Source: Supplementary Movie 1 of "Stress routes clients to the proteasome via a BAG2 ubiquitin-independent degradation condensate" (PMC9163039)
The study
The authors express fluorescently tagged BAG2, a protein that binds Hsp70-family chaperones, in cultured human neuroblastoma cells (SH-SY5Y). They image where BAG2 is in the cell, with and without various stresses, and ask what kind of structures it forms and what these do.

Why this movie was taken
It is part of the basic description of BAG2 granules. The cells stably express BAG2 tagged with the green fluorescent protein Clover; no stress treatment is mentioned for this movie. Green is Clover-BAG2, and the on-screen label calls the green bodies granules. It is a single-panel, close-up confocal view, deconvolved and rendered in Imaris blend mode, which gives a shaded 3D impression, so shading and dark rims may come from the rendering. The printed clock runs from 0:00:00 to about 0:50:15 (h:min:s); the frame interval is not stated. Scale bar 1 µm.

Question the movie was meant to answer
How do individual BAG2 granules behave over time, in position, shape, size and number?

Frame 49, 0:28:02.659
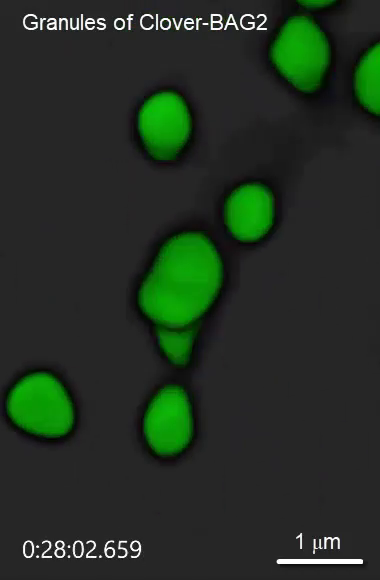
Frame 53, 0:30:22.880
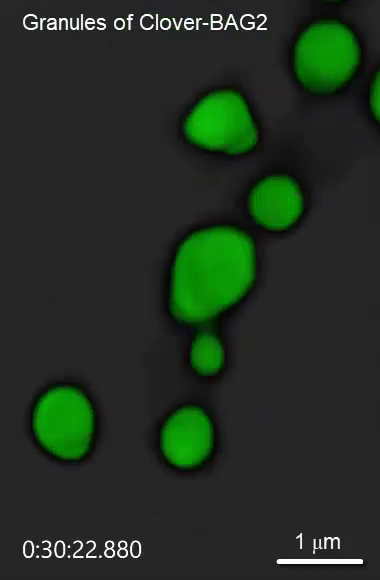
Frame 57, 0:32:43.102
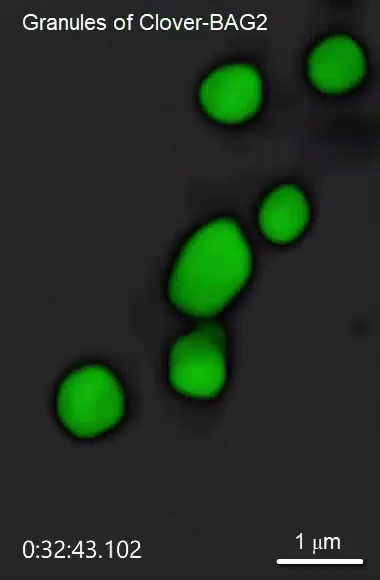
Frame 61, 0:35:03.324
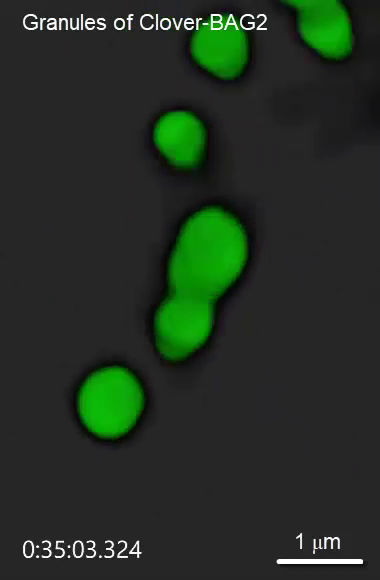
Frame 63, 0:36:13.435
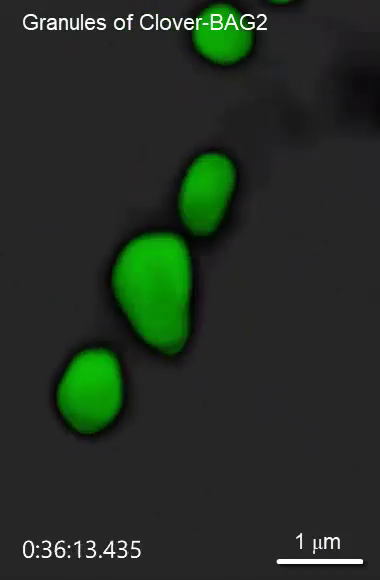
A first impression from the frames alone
Facing tips and a bead in the gap: a bridge of BAG2 material may pull or guide two granules together before they join. Seen: at 28:02 a dim cone under the large body points at the granule below, and that granule is teardrop-shaped with its narrow end pointing back. At 30:22 the cone has become a bead on a faint neck. At 32:43 a dim cap fills the gap and the granule has moved about 0.85 µm closer while the large body barely moves. At 35:03 a broad neck joins them. The notes treated the cone as one body's lobe and did not mention that both partners taper toward each other. Established: surface tension alone does not hold a tip on a free droplet or pinch a bead from a compact one; a stretched thread, an adhesive bridge or an outside pull can. Inference: a thin BAG2-rich thread or tether may link the granules, form a bead and then draw them together. A small granule (the earlier tiny one) passing between them in depth is the main rival.

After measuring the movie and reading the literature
The apparent bridge is probably a third granule
The cone and bead that seem to bridge two BAG2 droplets before they merge are best explained as a third, small droplet already visible for several volumes beforehand; no thread pulling the droplets together was found, though one thinner than the microscope can resolve cannot be ruled out.

Three things could not be tested: the depth of each body (no z-stack), the identity of the small granule across the unrecorded two minutes before the cone appears, and whether tapers predict fusion partners (only one clear event).

BAG2 granules are droplet-like bodies that fuse. Before one fusion the first reader saw a cone, a bead and a tapered partner, and proposed a bridge that draws two droplets together. The shapes are there, but frames 49-61 hold only four volumes about two minutes apart.

The bead has a simpler origin. In 9 of 9 volumes from frame 25 to 53 there is exactly one interior body under 0.46 um; in the last two it is the cone and the bead, and from frame 57 to 73 there is none. The count holds at other thresholds, except that at the lowest the cone merges with the large body. The step from frame 46 to the cone, about 0.9 um, is large but below the largest step of any granule.

No bridge was seen. Between cone or bead and the lower granule there is no green excess, and a dark seam separates it from the large body. A simulation limits both statements: a thread of 0.03 um radius would be missed, and neighbours in one plane also show a seam, so I no longer claim a difference in depth. Nor did simulated granules behind the large body give a pointed cone. The small body is also dimmer than before, 130 and 143 against 183, which fits depth, loss of material or another object.

Pulling was not shown. The lower granule moved 0.73-0.88 um, yet it moved 1.11 um two volumes before the cone. Tapers do not face neighbours overall (mean cosine 0.04, n=108, p=0.26). Two subsets are weakly positive (p=0.05 and 0.03); for the most tapered third this vanishes without frames 49-61. The measure does score the visible case at 0.92.

All four other movies were viewed and are too coarse. The paper reports fusion in Fig. 1c and on microtubules in Supplementary Fig. 9b; I found no bridge described. ER tubules mark division sites of other condensates, but no ER marker was used here.

I conclude that a third small granule most likely explains the cone and bead (0.82). Whether it touches its neighbours, at what depth it lies and what moves the granules is untested. A BAG2 thread pulling granules together is not supported (0.06).

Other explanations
1. BAG2 thread or bridge that beads and pulls, 0.06. For: cone and teardrop face each other in frame 49; a large step at 53-57; the cone is more pointed than simulation predicts. Against: no green excess in the gap in 2 of 2 volumes; a larger step of the same granule without cone or bead. Tapers do not generally face neighbours: mean cosine 0.044, n=108, p=0.26. Most tapered third: 0.19, n=36, p=0.05; most tapered and within 0.3 um: 0.33, n=17, p=0.03; without frames 49-61 the most tapered third gives 0.04, n=29, p=0.39. The two weak positives go against my reading; granules repeat between volumes, so these p values are too optimistic. A thread of radius 0.03 um would be missed.
2. Cone is a lobe of the large body, pinched off, 0.05. For: pointed shape. Against: the known small granule would have to vanish in the same interval.
3. Shared track or narrow process (microtubule, ER) aligning and stretching the granules, 0.07. For: the paper shows fusion on microtubules. Against or untested: no marker here.
4. Rendering rims: dark rims and grey haze are present throughout and can mimic faint connections; they do not create the bead.

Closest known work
Nearest opened: PMC9163039 (source; passages), same movie, reports fusion of BAG2 condensates. PMC13142436 (opened, passages): BAG2 preprint in H4 cells with IFN-gamma, condensates fuse and divide and sit at the ER; no thread before fusion in the passages read. PMC10088059 (opened, passages): ER tubules mark constriction and division of P-bodies and stress granules; an outside structure shaping condensates, but in fission and with an ER marker. Abstract only: PMC9106579 (stress granules and microtubules adhere), PMC13308056 (condensate capillary bridges between microtubules in vitro), PMC7946874 (limited droplet fusion in Ciona). Left as new: nothing established; only the untested idea that a small granule may act as a stepping stone.

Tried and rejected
Faint bridge in the gap: no green excess, but thin threads are below the simulated limit. Tapers facing neighbours as a rule: null overall, weak positives only when this event is included. Fast approach as proof of pulling: larger step without a bridge. Dark seam as proof of different depth: dropped, since the simulation gives it within one plane. Grey haze as weak BAG2 signal: not distinguishable from rendering. Other movies: too coarse.

